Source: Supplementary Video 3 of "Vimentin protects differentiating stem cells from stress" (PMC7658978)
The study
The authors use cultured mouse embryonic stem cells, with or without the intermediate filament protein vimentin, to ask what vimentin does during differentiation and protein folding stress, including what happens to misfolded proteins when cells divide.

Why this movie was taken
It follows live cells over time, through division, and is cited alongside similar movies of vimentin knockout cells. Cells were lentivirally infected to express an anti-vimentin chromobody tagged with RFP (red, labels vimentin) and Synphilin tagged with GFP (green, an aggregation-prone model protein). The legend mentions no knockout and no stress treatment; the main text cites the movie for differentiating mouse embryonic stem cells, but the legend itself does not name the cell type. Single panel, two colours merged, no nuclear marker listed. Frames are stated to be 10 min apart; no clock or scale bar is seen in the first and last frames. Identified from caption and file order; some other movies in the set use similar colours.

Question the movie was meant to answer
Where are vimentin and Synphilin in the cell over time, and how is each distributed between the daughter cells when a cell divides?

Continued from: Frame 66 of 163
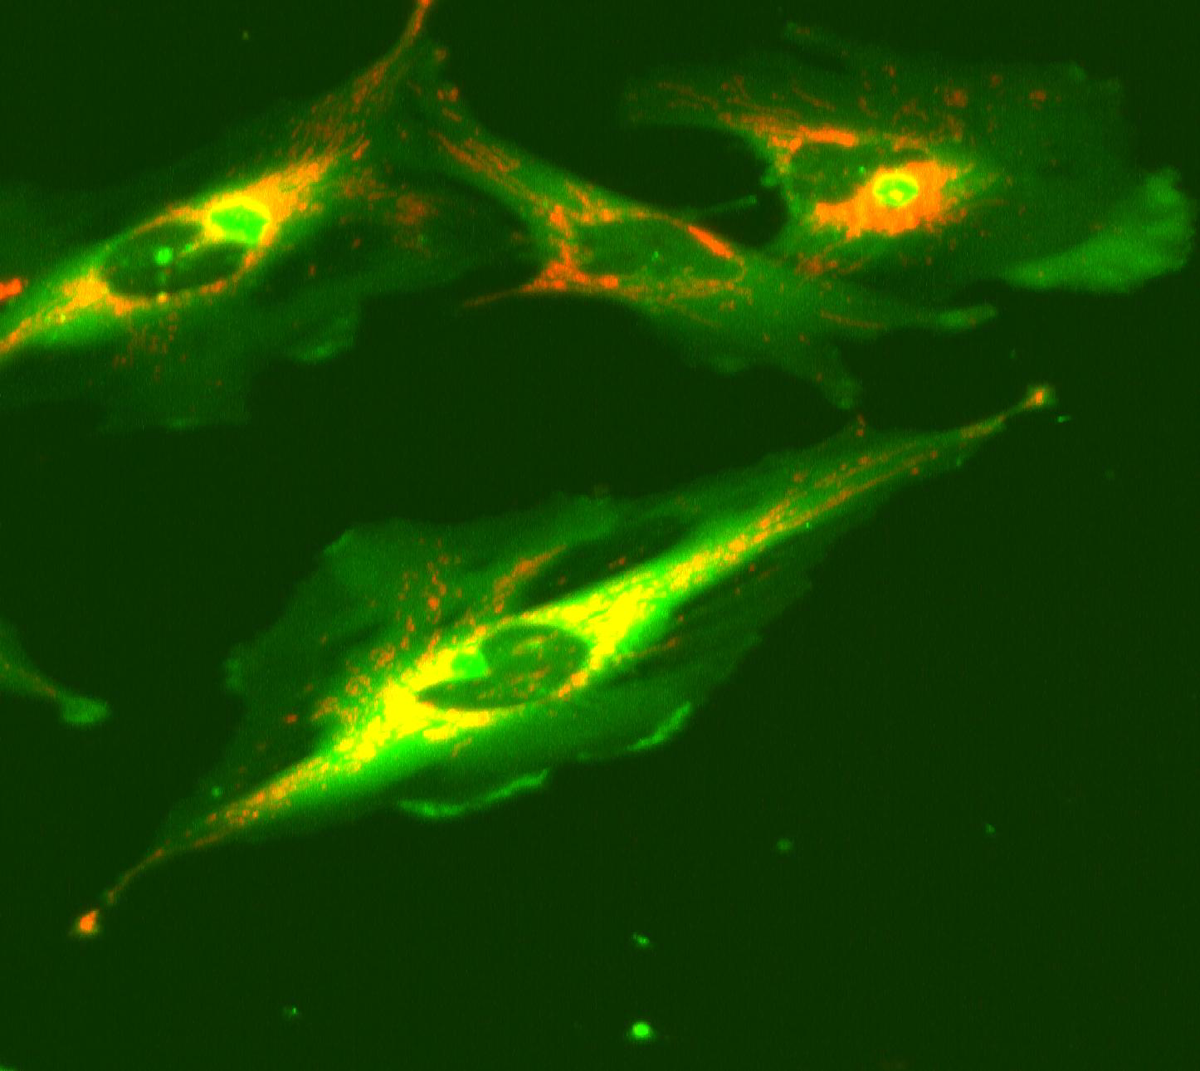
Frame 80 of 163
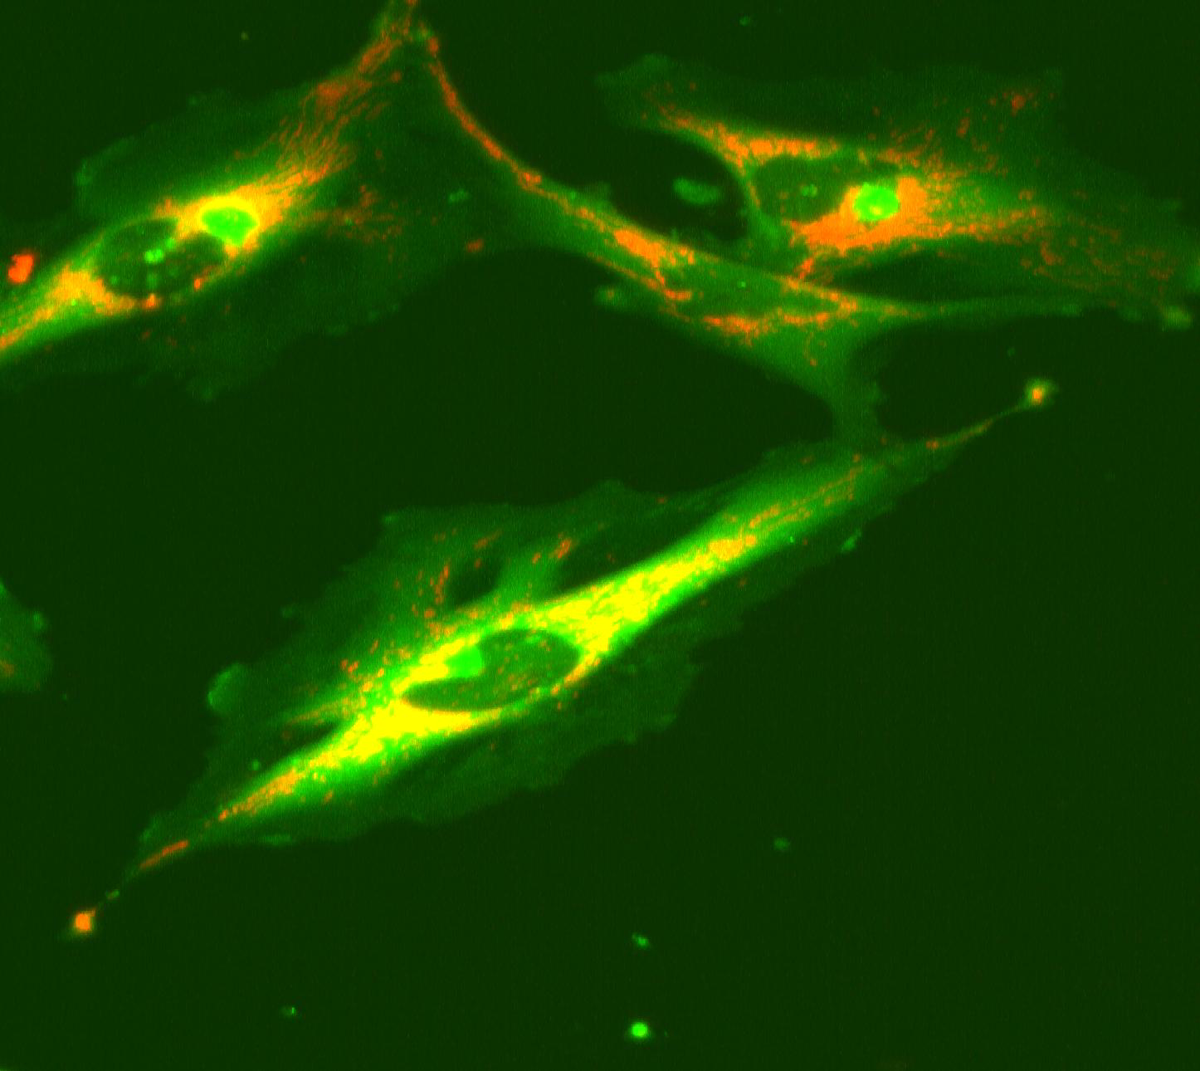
The smaller daughter rebuilds its shape and vimentin network again without forming a visible Synphilin inclusion, so the difference between the sisters persists. Its side tail retracts during the first 50 minutes, gathering vimentin densely behind the nucleus and leaving a few specks where the tail was. That mass then opens along the nuclear margins and forward, while vimentin aligns into a bundle along the lengthening rear process, probably drawn out under tension. The front divides into two arms: one extends beneath its sister, and the other meets the lower cell and broadens. The two-colour merge cannot distinguish overlap from a junction.

The larger daughter's inclusion stays compact beside its nucleus while vimentin streams from the dense surrounding mass into the lamella. The cage therefore remains dynamic without the inclusion dispersing.

The lower cell's Synphilin-rich body holds its nuclear-edge position, strengthening its identification as an inclusion. Its left tether leaves an isolated vimentin segment between the body and fixed tip, consistent with stretching or partial withdrawal. The upper neighbour's inclusion remains caged.

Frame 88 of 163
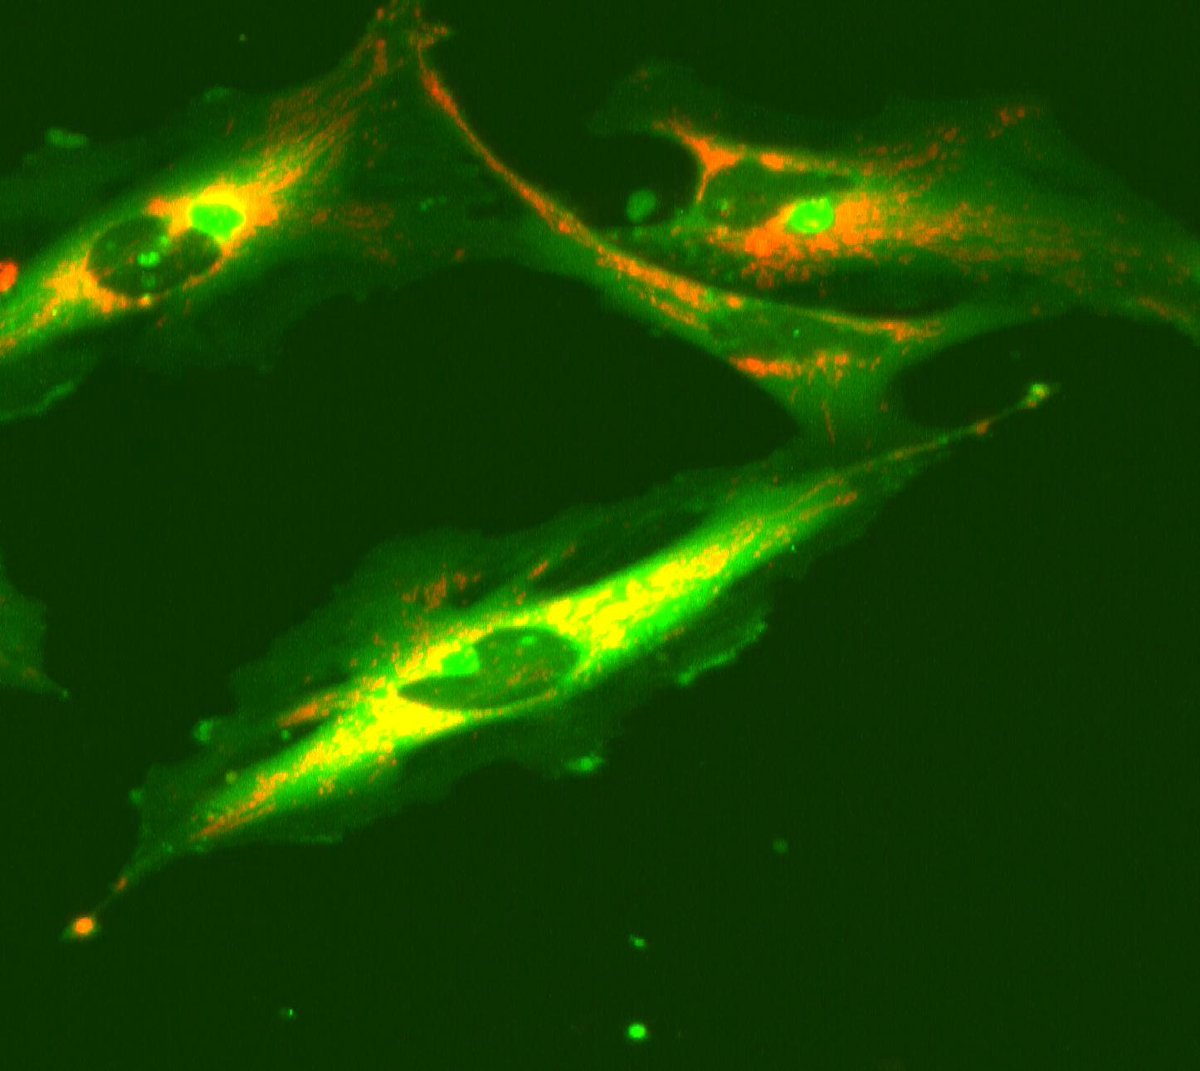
The larger daughter reverses its internal polarity without giving up its inclusion. Nucleus and inclusion shift together away from the broad lamella, mostly in the last 30 minutes, while a small protrusion forms beneath the nucleus at the former rear. The inclusion stays on the lamella side, so the pair probably shares an anchorage that tolerates rearward as well as forward travel. Its dense vimentin mass loosens and draws into streams toward the lamella, perhaps stretched as the nucleus backs away.

The smaller daughter moves its nucleus toward its fork and still forms no comparable inclusion. Vimentin lengthens along the rear process, and a fine filament enters the arm touching the lower cell after that arm was already established, again following protrusion.

In the lower cell, the isolated vimentin segment moves outward and joins the tip within about 40 minutes, so it was not simply being withdrawn, as I suggested; vimentin can move either way along these tethers. Its inclusion and the upper neighbour's stay beside their nuclei.

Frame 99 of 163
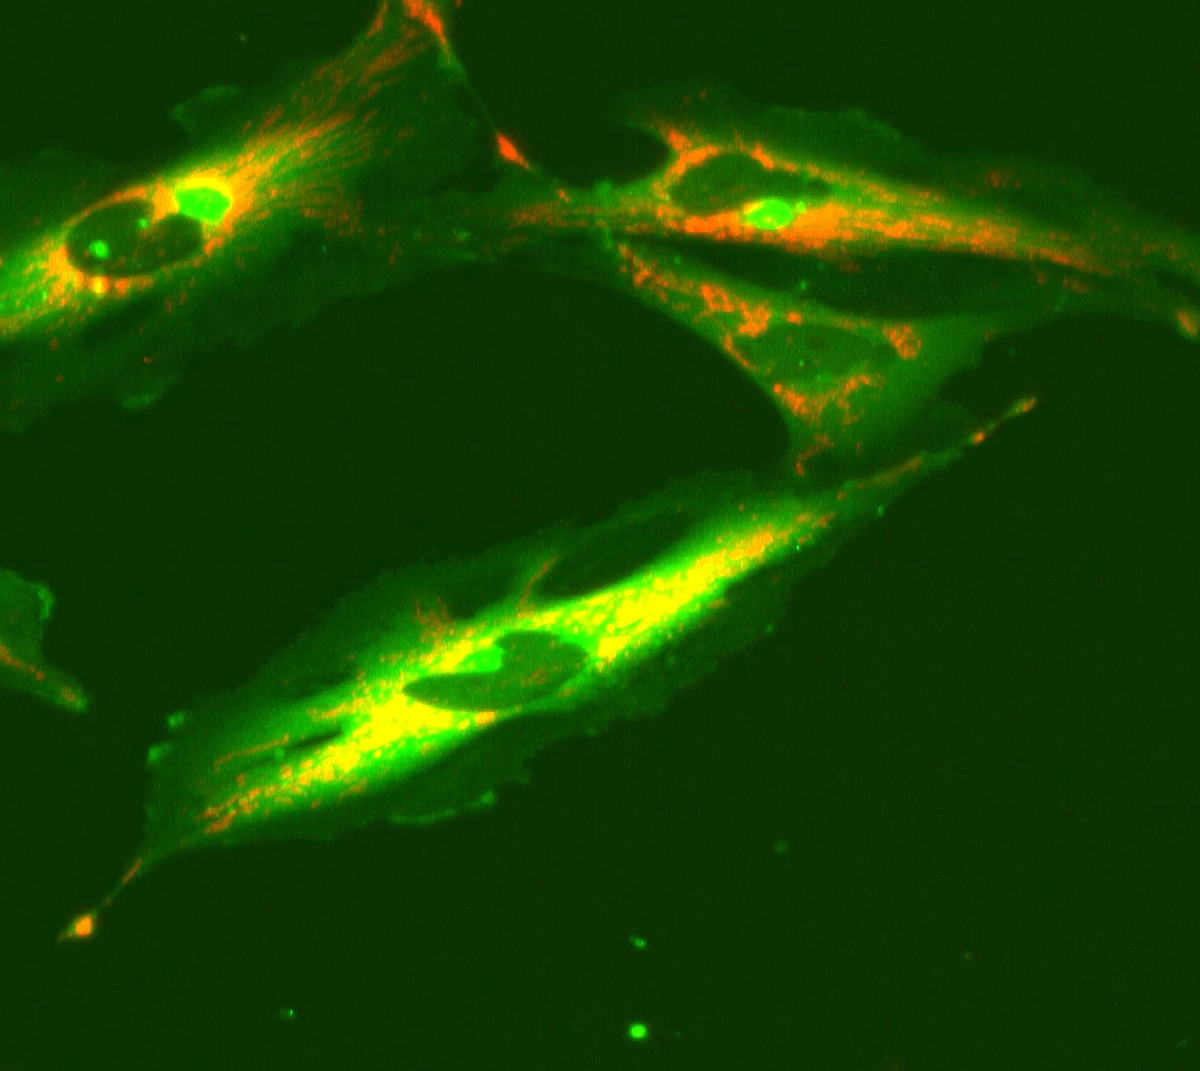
The smaller daughter loses tension along its rear, and its vimentin relaxes from a straight bundle into crumpled loops. The rear process first thins near its far tip, then the bundle parts within it. One clump stays out on the fine tether while the rest draws toward the nucleus and curls, as does the filament in the arm to the lower cell. Slack filaments buckling is the likeliest cause, though remodelling could contribute. It still forms no comparable inclusion.

The larger daughter follows through on its reversal: the small protrusion at its former rear lengthens toward the upper neighbour, crossing its sister's tether. A thin vimentin strand enters midway through and more follows, while the remaining vimentin aligns along the narrowing cell. The inclusion shifts with the nucleus and stays compact, with a small satellite beside it, so the cage reshapes without dispersing it.

In both neighbours, the inclusions remain at the nuclear edge; each appears to sit in a notch of the nucleus, perhaps indenting it.

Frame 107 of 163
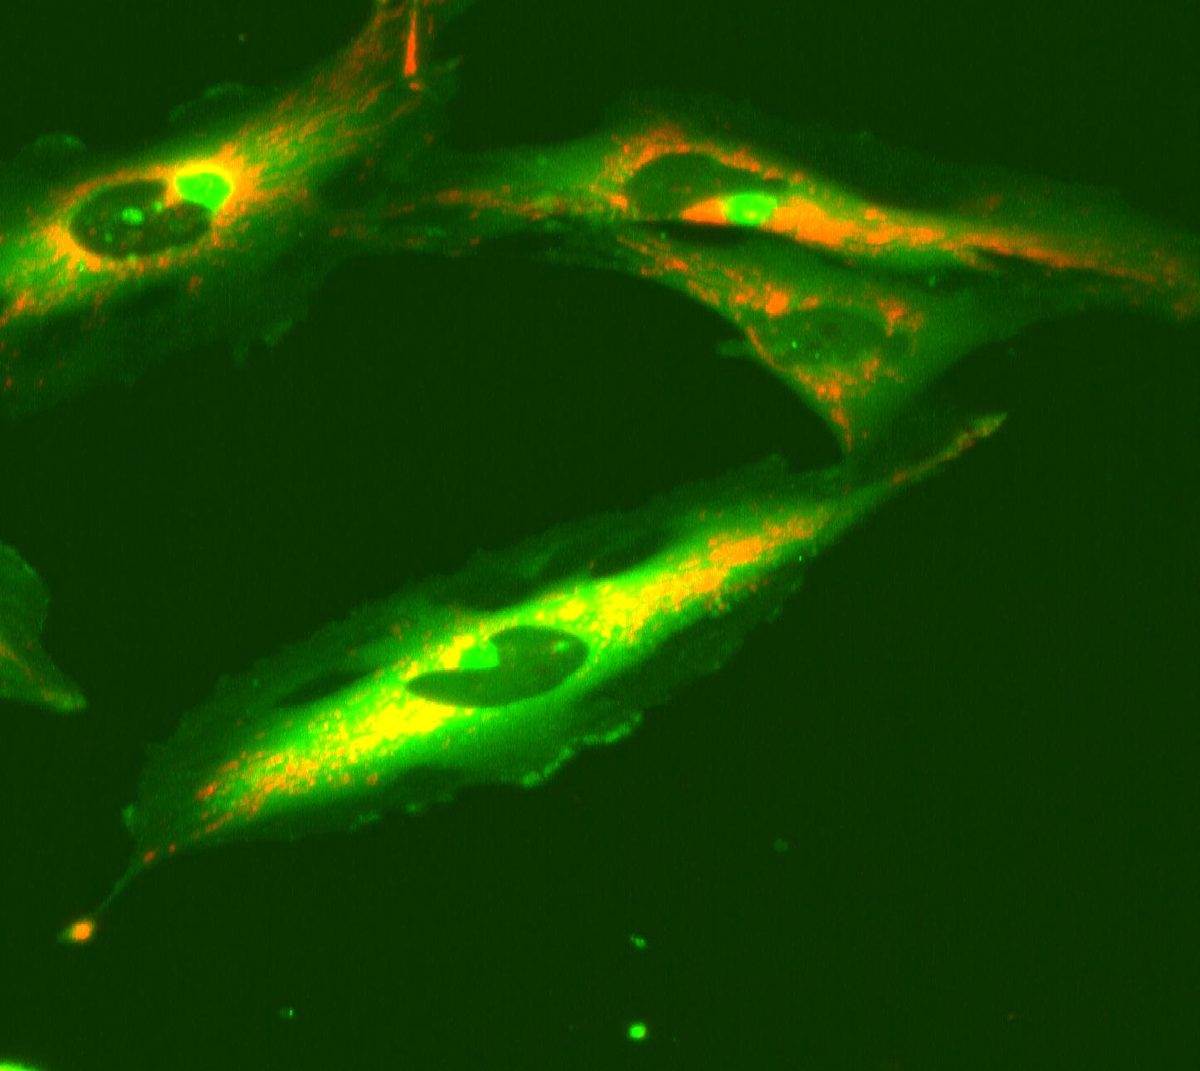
The smaller daughter loses its fine rear link, and vimentin stays with the detached part. The clump on the tether moves outward over the first 40 minutes and joins the vimentin-rich tip at the upper neighbour, after which the tether is no longer visible. Elastic recoil after a break would explain this, leaving the daughter with less vimentin unless that tip belonged to the neighbour. Its nucleus shifts away from the lost link, and the arm to the lower cell tapers as vimentin aligns into it. Tension may be returning there. No comparable inclusion forms.

The larger daughter's new front broadens with Synphilin and vimentin strands as its nucleus advances. The inclusion follows by a smaller distance, so the coupling has slack; it stays compact, flanked by dense vimentin, and its satellite is no longer distinct, either merged or hidden.

The lower cell's inclusion remains in its nuclear notch. In the upper neighbour, a small Synphilin body overlapping the nucleus drifts toward the stationary main inclusion. It traces back to the particle this cell captured from outside in the first hour, so it is probably riding above the nucleus, inside the cell or on its surface, rather than having formed there.

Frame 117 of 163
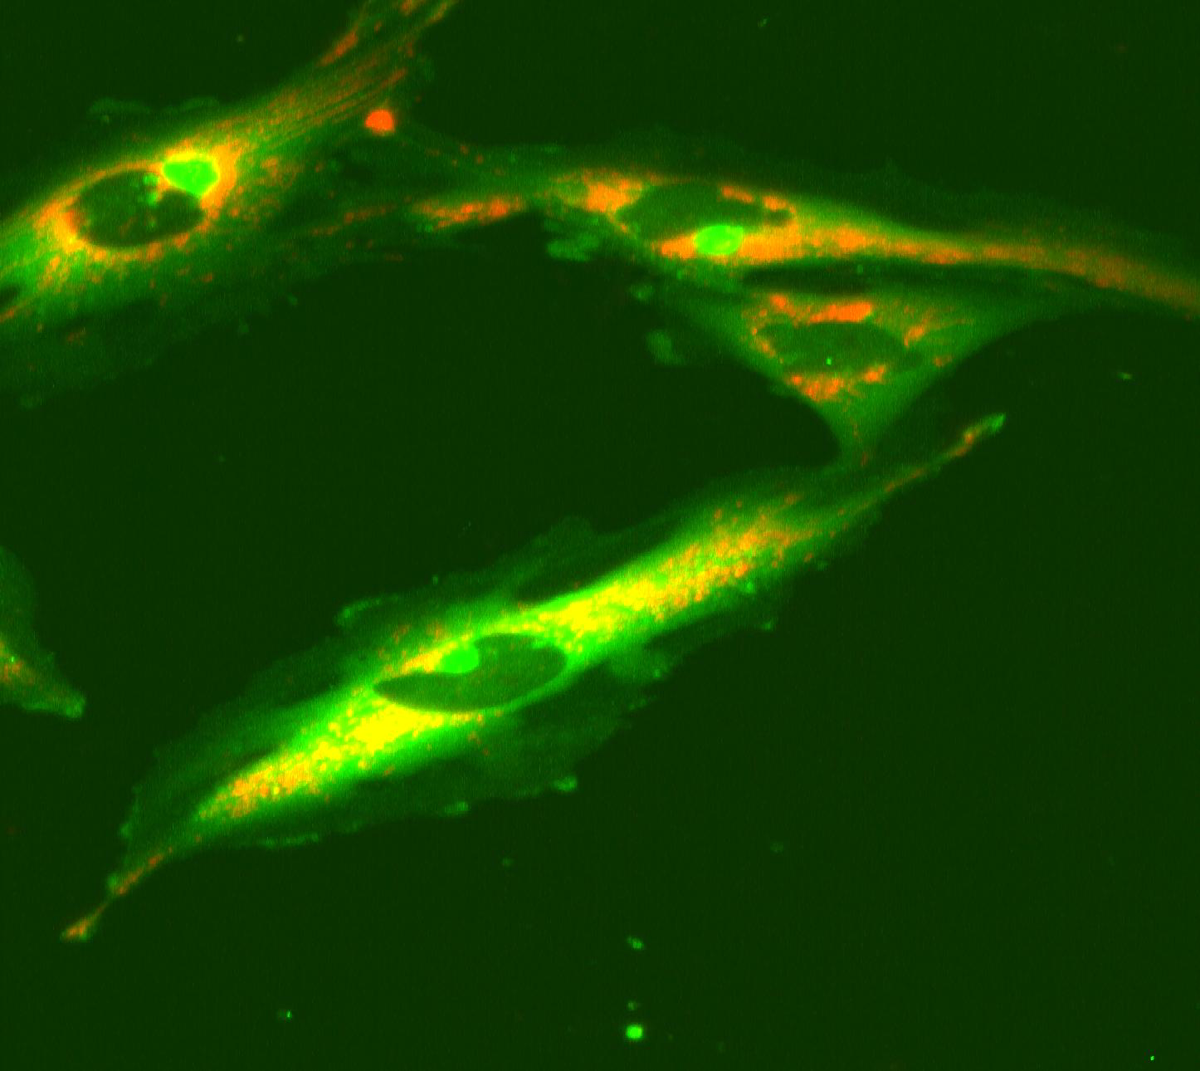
The smaller daughter loses its second long arm, the one under its sister, and compacts into a triangle anchored at the lower cell. Its margin withdraws in steps, leaving small Synphilin-containing patches that look like residual adhesion or torn membrane. The largest, a side protrusion that grew for about 50 minutes, stays joined to the cell by a thin sheet while the thicker cytoplasm pulls back behind it. Its scattered vimentin gathers into dense bands on two sides of the nucleus, probably swept inward as the arm shortens. Still no comparable inclusion forms.

The larger daughter's inclusion now moves toward the new front, sliding along the nuclear edge and recovering the distance it had lagged, which supports a slack coupling. Its flanking vimentin moves too, and more collects ahead of the nucleus.

At the upper neighbour's edge, the vimentin rod shortens into a round clump and moves inward, probably recoiling, though its owner is unclear. That neighbour's small Synphilin body reaches the main inclusion; contact or fusion cannot be distinguished. The lower cell's inclusion shifts with its notched nucleus.

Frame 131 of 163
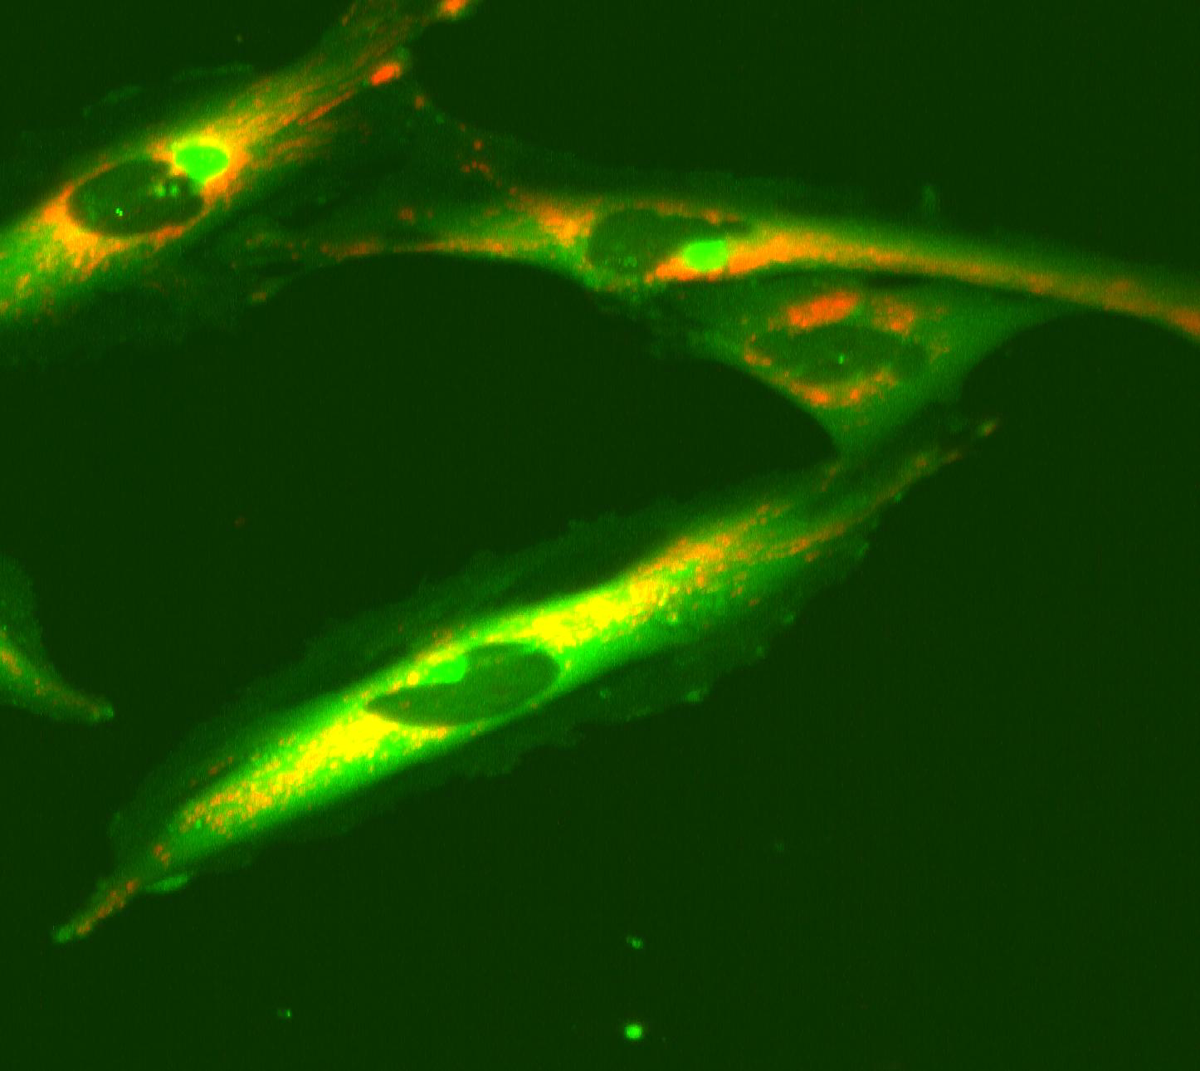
The larger daughter keeps moving toward the upper neighbour, and its nucleus again outruns the inclusion. The nucleus advances along the cell axis while the compact inclusion shifts less and ends near its trailing end, so their coupling still has slack. Ahead, coarse vimentin clumps draw into a thin strand along a smooth, concave margin, consistent with filaments aligning under tension.

The smaller daughter stays anchored between its sister and the lower cell, with no comparable inclusion. The side protrusion at its withdrawn margin fades over about an hour and then spreads and brightens again in nearly the same place, so it is a live membrane fold that keeps remodelling. One perinuclear vimentin band shortens and thickens late on.

The upper neighbour probably owns the vimentin clump: it moves inward, stretches parallel to that cell's filaments, then travels outward. Several small Synphilin bodies remain over its nucleus, giving no clear sign of fusion with its inclusion.

In the lower cell, lamella fills around both tapered ends as their vimentin tips spread into strands and fragments. Its inclusion remains in the nuclear notch.

